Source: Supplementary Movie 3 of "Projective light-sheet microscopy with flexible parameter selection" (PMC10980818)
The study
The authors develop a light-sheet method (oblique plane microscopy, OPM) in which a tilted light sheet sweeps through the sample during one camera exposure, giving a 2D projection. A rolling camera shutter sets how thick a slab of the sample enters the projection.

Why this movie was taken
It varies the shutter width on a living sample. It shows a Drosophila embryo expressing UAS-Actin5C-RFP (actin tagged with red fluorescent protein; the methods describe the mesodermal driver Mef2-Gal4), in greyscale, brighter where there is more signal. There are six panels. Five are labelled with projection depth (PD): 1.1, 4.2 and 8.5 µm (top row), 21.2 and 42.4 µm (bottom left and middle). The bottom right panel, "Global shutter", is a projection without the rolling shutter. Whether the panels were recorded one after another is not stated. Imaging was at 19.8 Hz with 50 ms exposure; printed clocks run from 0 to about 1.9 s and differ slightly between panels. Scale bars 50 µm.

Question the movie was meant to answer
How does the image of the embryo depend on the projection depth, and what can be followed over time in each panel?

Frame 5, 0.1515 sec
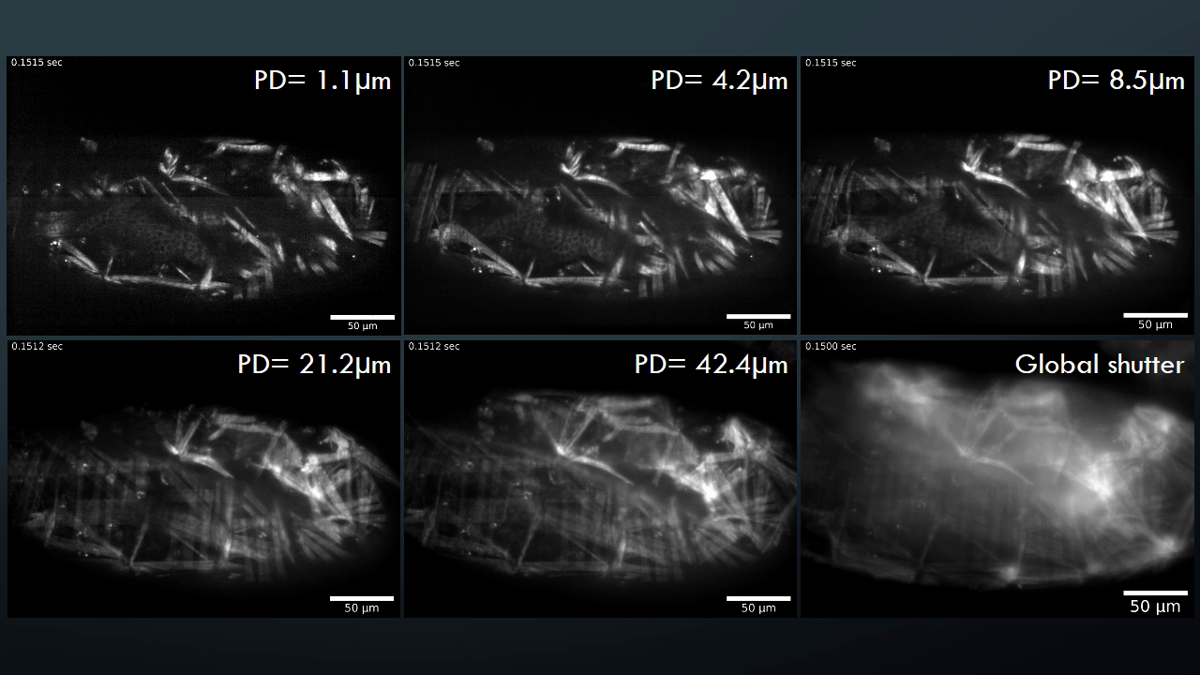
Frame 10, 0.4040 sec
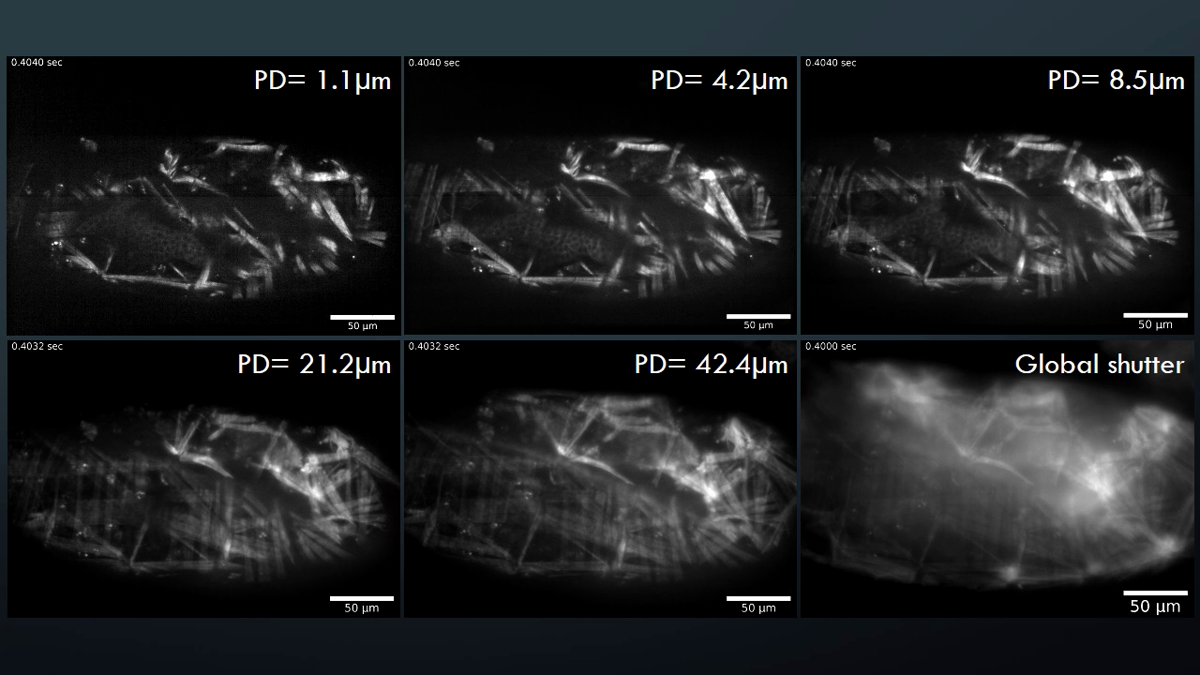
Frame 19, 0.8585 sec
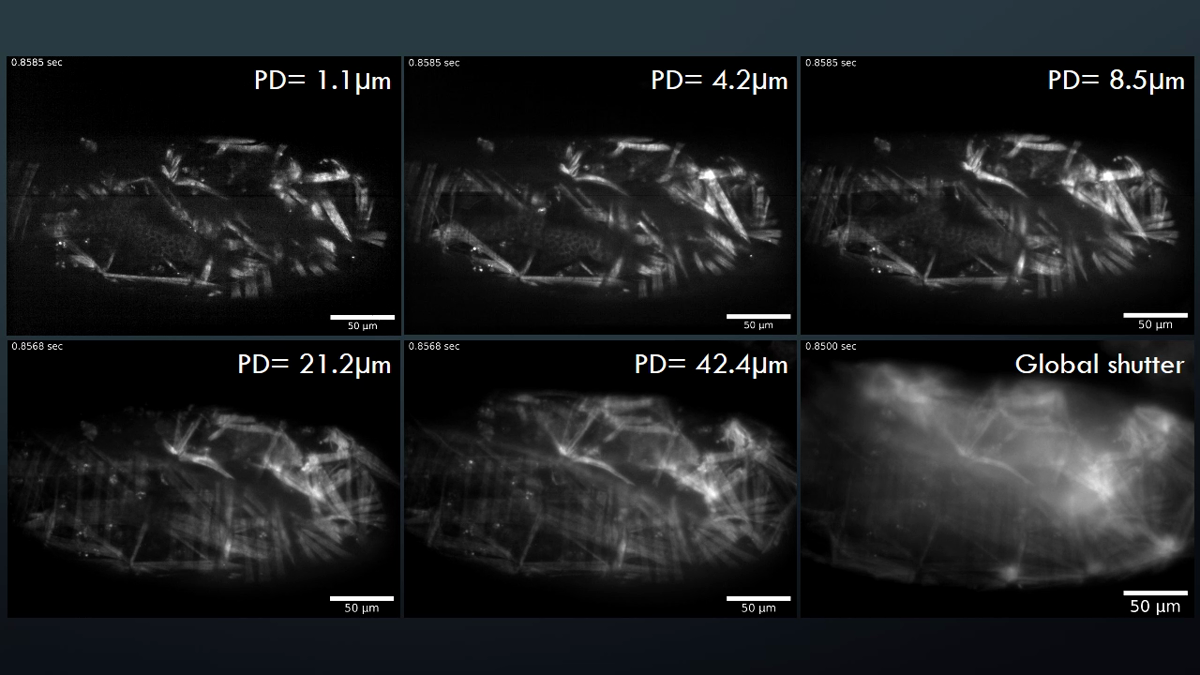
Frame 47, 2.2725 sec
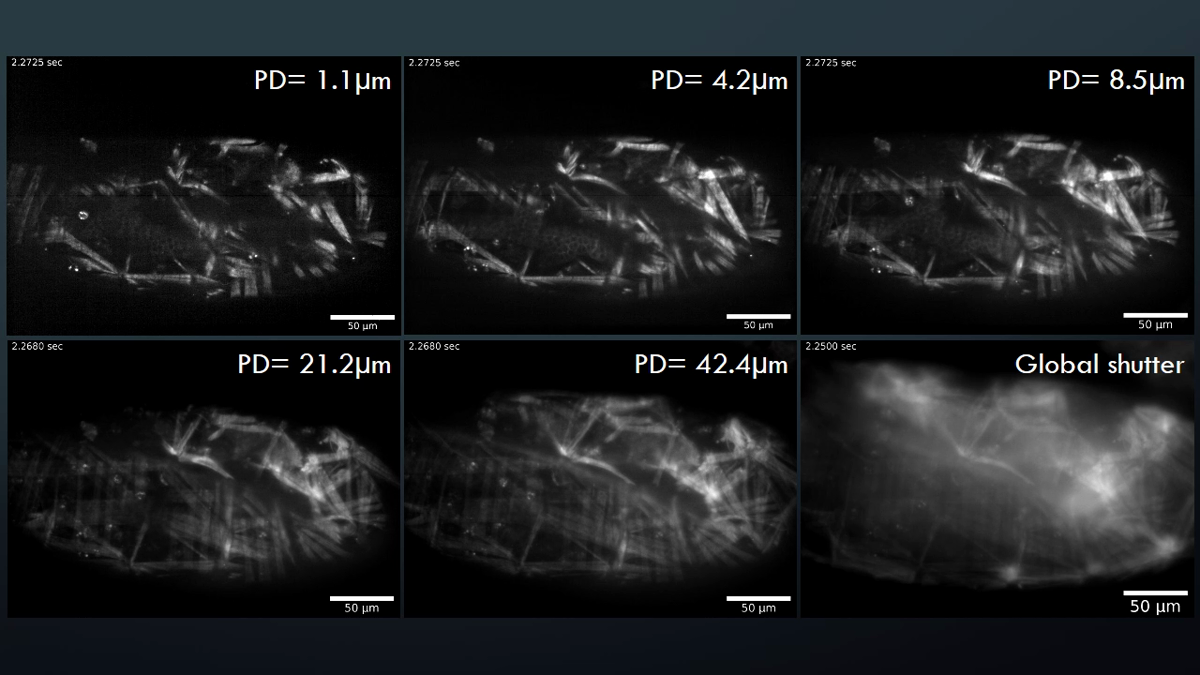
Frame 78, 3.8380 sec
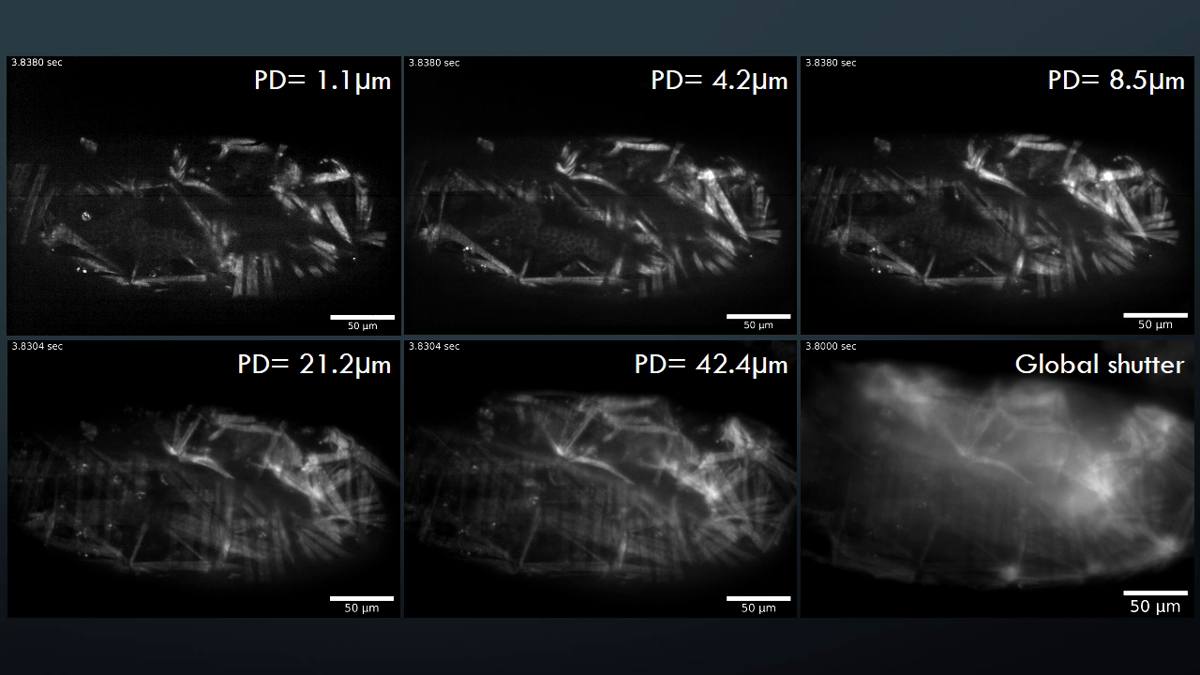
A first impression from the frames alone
Trunk wall shortens in sequence from rear toward the presumed head over several seconds. Seen: the wall behind the strap shortens first (about 47 to 42 µm by 0.86 s). The strap then shortens (about 63 to 49 µm by 1.5 s), and the wall ahead of it follows (about 42 to 35 µm by 3.8 s). Each partly lengthens again while the presumed head tip moves about 1 µm or less. Known: newly hatched larval waves last about 1.4 s and first complete embryonic waves about 10 s. Inference: a slow forward peristaltic wave in an immature motor circuit. The order rests on one event, and calling it forward depends on the presumed head being the head.

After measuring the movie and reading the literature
A fly embryo's body wall contracts in sequence
In one five-second clip of one fly embryo, three neighbouring stretches of the body wall shorten one after another while the opposite wall slides the same way at the same time, which looks like a single crawling-type wave of the kind already described in fly embryos before hatching.

One event in one embryo was seen, and it did not recur in the three other movies opened. The tests that would establish its cause cannot be run on this material: there is no record of muscle or nerve activity, no second bout, no depth information and no head marker.

What is seen is an order of shortening along the lower wall in the 1.1 µm panel. The stretch behind the long strap shortens from 47.4 to 43.1 µm, half-way by about 0.5 s. The strap follows, from 65 to 70 µm down to 52 µm, half-way at 1.2 to 1.3 s; the range reflects an ambiguous end before frame 22. The wall ahead shortens last, from 66.6 to 51.5 µm, half-way at about 2.8 s. Moving the tracked points and changing the template size kept this order in 200 of 200 draws, which shows that the measurement is stable, not that embryos do this repeatedly. The rear and strap lengthen again as the next stretch shortens.

Does the tissue shorten, or does it leave the thin slice? Muscles do enter and leave, and the strap grew no brighter per length as it shortened, which speaks against contraction. On the other side, the strap's two ends and the texture between them converge, and the same measure is flat before the event and in the nearly still 8.5 µm panel. Rows above the strap give a similar average slope but a different, step-like pattern, so this test supports compression without proving it. Foreshortening by tilt is unlikely, because a strap tilted by about 40 degrees should not stay visible end to end in 1.1 µm. The opposite wall slides by a similar distance at about the same time, though its own ordered shortening was not resolved.

A single peristaltic wave is the best explanation, at about 80%. Forward direction needs the fan end to be the head, and a backward wave remains possible. The front stretch may be folded passively. The reader's immature circuit is untested. One late rear measure and the opposite movement in the 4.2 µm panel do not fit a simple repeated wave.

The source paper uses this embryo to compare projection depths. Its Supplementary Fig. 2 shows one still per depth and no time course, and neither the figures nor the passages read report the wave. Forward and backward bilateral waves in stage 17 embryos are already described with mid-plane muscle kymographs, and embryonic waves are known to begin slow, about 10 s. What is left is a finely timed example of known behaviour.

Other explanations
1. Roll or tilt through the thin slab. FOR: muscles enter and leave (far-left bands from about frame 10, strut gone about frame 58, transverse bands fading after about 86). AGAINST: strap visible end to end, internal convergence, both walls sliding together. About 8% as sole cause; likely contributes to rear and front numbers.
2. Strap end clipped by the section. FOR: brightness test. AGAINST: the two ends and the texture between converge. About 7% for the strap; it would not explain the apex moving 20 µm.
3. Backward wave, fan end posterior. Not excluded; about 20 to 25%. Both directions are known in embryos.
4. Local or muscle-driven rear contraction pushing the trunk, with passive folding ahead. FOR: front shortens as the strap arrives; no activity recorded. AGAINST: strap re-lengthens while the front shortens. About 10%.
5. Drift. AGAINST: transverse bands and fan end move only a few px. Under 2%.

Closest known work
Nearest: PMC10713690 (opened). Wild-type stage 17 embryos with muscle markers at the middle plane, kymographs on both sides; forward and backward, bilaterally symmetrical waves, five maturation stages, 200 ms frames. Same: organism, imaging plane, muscle-spacing measure, wave. Differs: many embryos over hours; here one wave at 50 ms. Left as new: nothing in kind, only finer timing of one wave.
PMC3631234 (opened): first complete embryonic waves about 10 s, about 1 s after hatching, summarised from earlier work.
PMC3616270 (opened): hatchling forward waves 1.39 ± 0.25 s, left and right together; freely crawling larvae.
PMC11175612 (opened): phases of embryonic movement onset; no segment-level wave in the passages read.
Crisp et al. 2008 (PMC3501643) could not be opened.

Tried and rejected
Loops as repeats: copies. Strap width: coarse 0.4 µm steps, not monotonic (4.4 µm at start, 3.2 at frame 22, 3.6 at frame 34). Brightness per length: no rise, counts against contraction. Upper-wall segment length (24.9 to 21.5 µm) too small against tracking spread to time a wave. Vesicle to apex as rear measure: begins at frame 16, 34.8 to 34.1 to about 38 µm, then 33.1 µm at the end, so its largest shortening is late and does not fit a simple single rear contraction. Texture tracking over frames 36 to 76 jumped between features; that script ended in an error after its first interval. The 4.2 µm panel was a poor texture control: only 4 windows passed. Per-panel optical flow mixed motion with early dimming.

